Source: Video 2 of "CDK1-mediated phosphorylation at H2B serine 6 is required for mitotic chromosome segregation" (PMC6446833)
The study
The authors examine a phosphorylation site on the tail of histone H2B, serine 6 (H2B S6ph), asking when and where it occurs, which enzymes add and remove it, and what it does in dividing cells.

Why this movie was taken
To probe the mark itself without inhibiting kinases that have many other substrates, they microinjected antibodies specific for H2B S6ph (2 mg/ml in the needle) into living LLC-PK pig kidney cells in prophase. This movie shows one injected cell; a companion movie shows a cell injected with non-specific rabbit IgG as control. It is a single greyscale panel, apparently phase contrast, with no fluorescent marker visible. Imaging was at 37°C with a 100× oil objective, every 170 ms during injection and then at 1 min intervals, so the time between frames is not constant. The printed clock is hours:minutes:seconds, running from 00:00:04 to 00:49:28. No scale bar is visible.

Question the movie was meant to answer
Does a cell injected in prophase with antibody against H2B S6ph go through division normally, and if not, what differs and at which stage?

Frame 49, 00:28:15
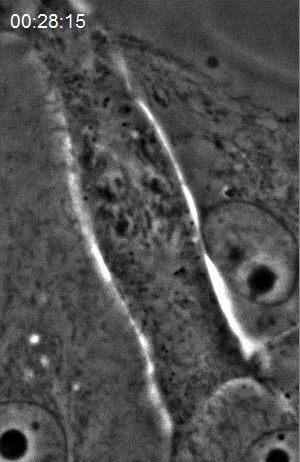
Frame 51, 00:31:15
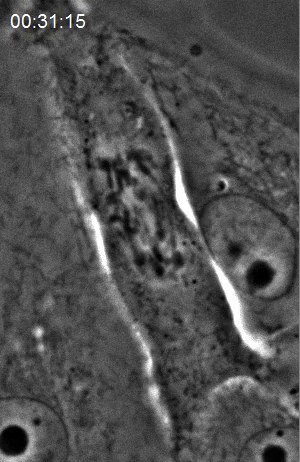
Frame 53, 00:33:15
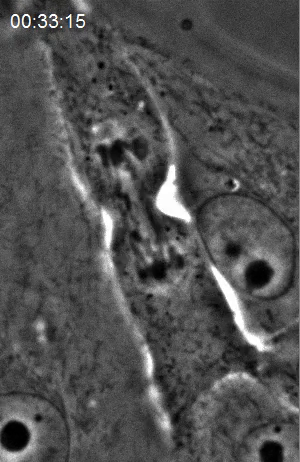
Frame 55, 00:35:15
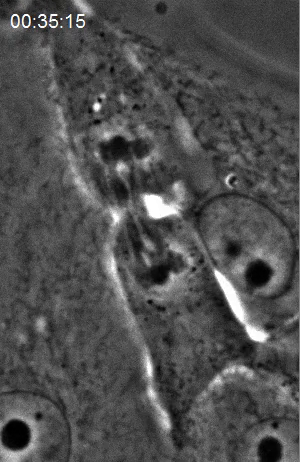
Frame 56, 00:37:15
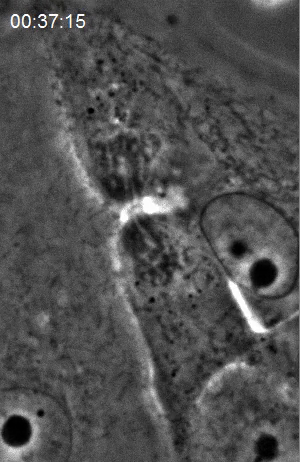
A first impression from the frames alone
The poleward ends compact normally while trailing strips persist, a pattern that looks like arm failure rather than centromere failure. By 33:15 to 35:15 each set has a dense, compact poleward mass, while several roughly parallel dark strips about as wide as chromosome arms run from it into the midzone. In established anatomy centromeres lead and arms trail, so most centromeres appear to have parted and moved while distal arms may still be joined. My summary's guess of poorly releasing centromeres does not predict this simply, because H2B S6ph is reported at inner centromeres. Arm cohesion, unresolved catenation or condensation failure spreading from the centromere would fit better. Without a DNA or centromere label this is inference, and the pale lines between strips could be microtubule bundles.

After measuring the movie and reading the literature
Chromosome ends stay bridged after leading ends part
In the one antibody-injected cell filmed, the leading ends of the chromosomes gather into two compact groups while dark strips about as wide as a chromosome still stretch between them as the cell pinches in two; this could be chromosome arms that stay joined, but without labels the movie cannot show which part of the chromosome is stuck.

The test that would settle this claim cannot be run: the movie has no centromere, telomere or DNA label. What follows concerns one filmed injected cell (1 of 1 injected movies; 0 of 1 control movies).

A chromosome pulled to a pole leads with its centromere and trails its arms. If sister arms stay joined, dense poleward groups should be linked by arm-wide strands. The first reader saw this and inferred arm failure rather than centromere failure.

The picture is real. Chromosomes align, then separate raggedly around 27-28 min. At 31:15 the poleward groups are still separate elements; by 33:15-35:15 each is one dense mass. Dark strips run between them. The midzone's darkest pixels (fifth percentile 23-35) approach chromosome grey levels, against 52-77 in the control's almost strip-free interzone. Strip width, 0.76-1.15 um, matches chromosomes in this cell, but also matches cytoplasmic texture, so it does not discriminate. 'Compact normally' needs qualifying: the sets end about 17 um apart, against about 30 um in the control.

The interpretation is plausible, not demonstrated. Dense poles with no deficit of dark area suggest that most leading ends arrived. But centromeres lead in nearly every bridged anaphase. Scattered blobs at frames 49-51 could be whole lagging chromatids. Some strips may be compressed cytoplasm; the control has fainter flanking bands, and the neck wedges do not lighten as the nuclei decondense. Among six injected cells in Fig S4C only two, this one and P3, show the pattern by eye, and in the two worst the chromosomes fail to segregate at all. That counts against a defect confined to arms, and I put the arm reading at 45% for this cell.

One premise needs correcting. The reader thought an arm defect unexpected because the mark sits at inner centromeres. The source paper shows it extended along cohesin-bearing arms in prophase, when injection was done. An arm effect is therefore possible; linking the two is my inference, and cause and mechanism are untested.

The paper reports bridges, trapped chromosomes and the cut phenotype, and shows this cell in Figs 8A, S4C and S4D. In what I read it does not ask whether arms or centromeres are stuck. The nearest precedent is non-cleavable Rad21 in human cells, where kinetochore labelling showed centromeres apart while arms stayed joined. What is left as new is only the untested suggestion that blocking this mark does likewise.

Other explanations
1. Whole lagging or unseparated chromatids with centromeres in the midzone (about 30%). For: scattered chromosome-sized blobs at frames 49-51; the paper's 'uncoordinated' segregation; 2 of 6 cells in which sets fail to part. Against: by frames 53-55 pole masses are dense and midzone material is drawn into long axial strips.
2. Compressed flanking cytoplasm or spindle-midzone fibres in a narrow cell as the main source (about 15%; likely for some strips, especially the smooth band by the furrow halo and the later neck wedges). For: the control also has darker bands beside a pale interzone; P8a shows fine fibres; wedges stay dark while nuclei decondense; cytoplasmic troughs have similar width. Against: control midzone is far lighter (fifth percentile 52-77 against 23-35), the cell's own cytoplasm has only 4-7% dark pixels, and the strips appear where anaphase chromosomes were.
3. Condensation failure spreading from centromeres (about 5%). For: it can give bridges. Against: prophase threads and metaphase plate look ordinary, and nothing shows spreading.
4. Centromere-specific failure in all chromosomes (about 3%): disfavoured by two dense poleward masses, not excluded for some chromosomes.
5. Phase halo or display artefact as sole cause (about 2%): furrow halo deepens nearby grey levels, but strips are present at frames 51-52 away from it.

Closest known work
Nearest: PMC1820851 (passages read). Non-cleavable Rad21 in HeLa gives anaphases with centromeres apart but arms cohered, asynchronous separation, and cut telophases with kinetochores at the poles. Same: the morphology and the arm-not-centromere reading. Differs: chromosome preparations and CREST labelling, and a different cause. It also cites separase depletion with arm failure and reports centromere regions separating before arms after Rad21 depletion. What is left as new: only the suggestion that antibody against H2B S6ph might give the same kind of failure, which is untested.
PMC2525683 (passages read): topoisomerase II loss in fly cells gives normal congression, then bridges presumed to be arms, but also centromere nondisjunction.
PMC3784504 (passages read): loss of NAP1, a histone chaperone related to SET, leaves cohesin on mitotic arms in fly cells; a mechanism lead only.
PMC11293436 (passages read): later H2B S6ph paper; the mark is enriched on late-anaphase chromosome aberrations in some tumour lines; no antibody injection or arm-versus-centromere test in those passages.
PMC4686863, PMC8565832 (search abstracts only): PICH and bridge resolution.
PMC6446833: source, opened.

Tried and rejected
Automatic segmentation of control sets failed for control frames 45, 46, 47, 48 and 57; hand-placed axes replaced it for frames 46-53 in a check, and the failed rows are not used. A minimum-cost dark path between poles was darker in the injected cell (mean 31-51 against 58-67 in correctly segmented control frames), but it can follow cytoplasm, so it does not prove DNA continuity. Edge-to-edge separation was noisy and not monotonic (4.4-21.8 um, frames 48-55), so hand-placed centres are preferred. Strip width was dropped as a discriminator because cytoplasmic troughs are similarly wide. Darkness integrated below a grey level was dropped: control midzone also scores high (94-615 against 746-1188), because pale cytoplasm contributes. Neck wedges were considered as trapped chromatin but left undecided, because they stay dark as the nuclei decondense.

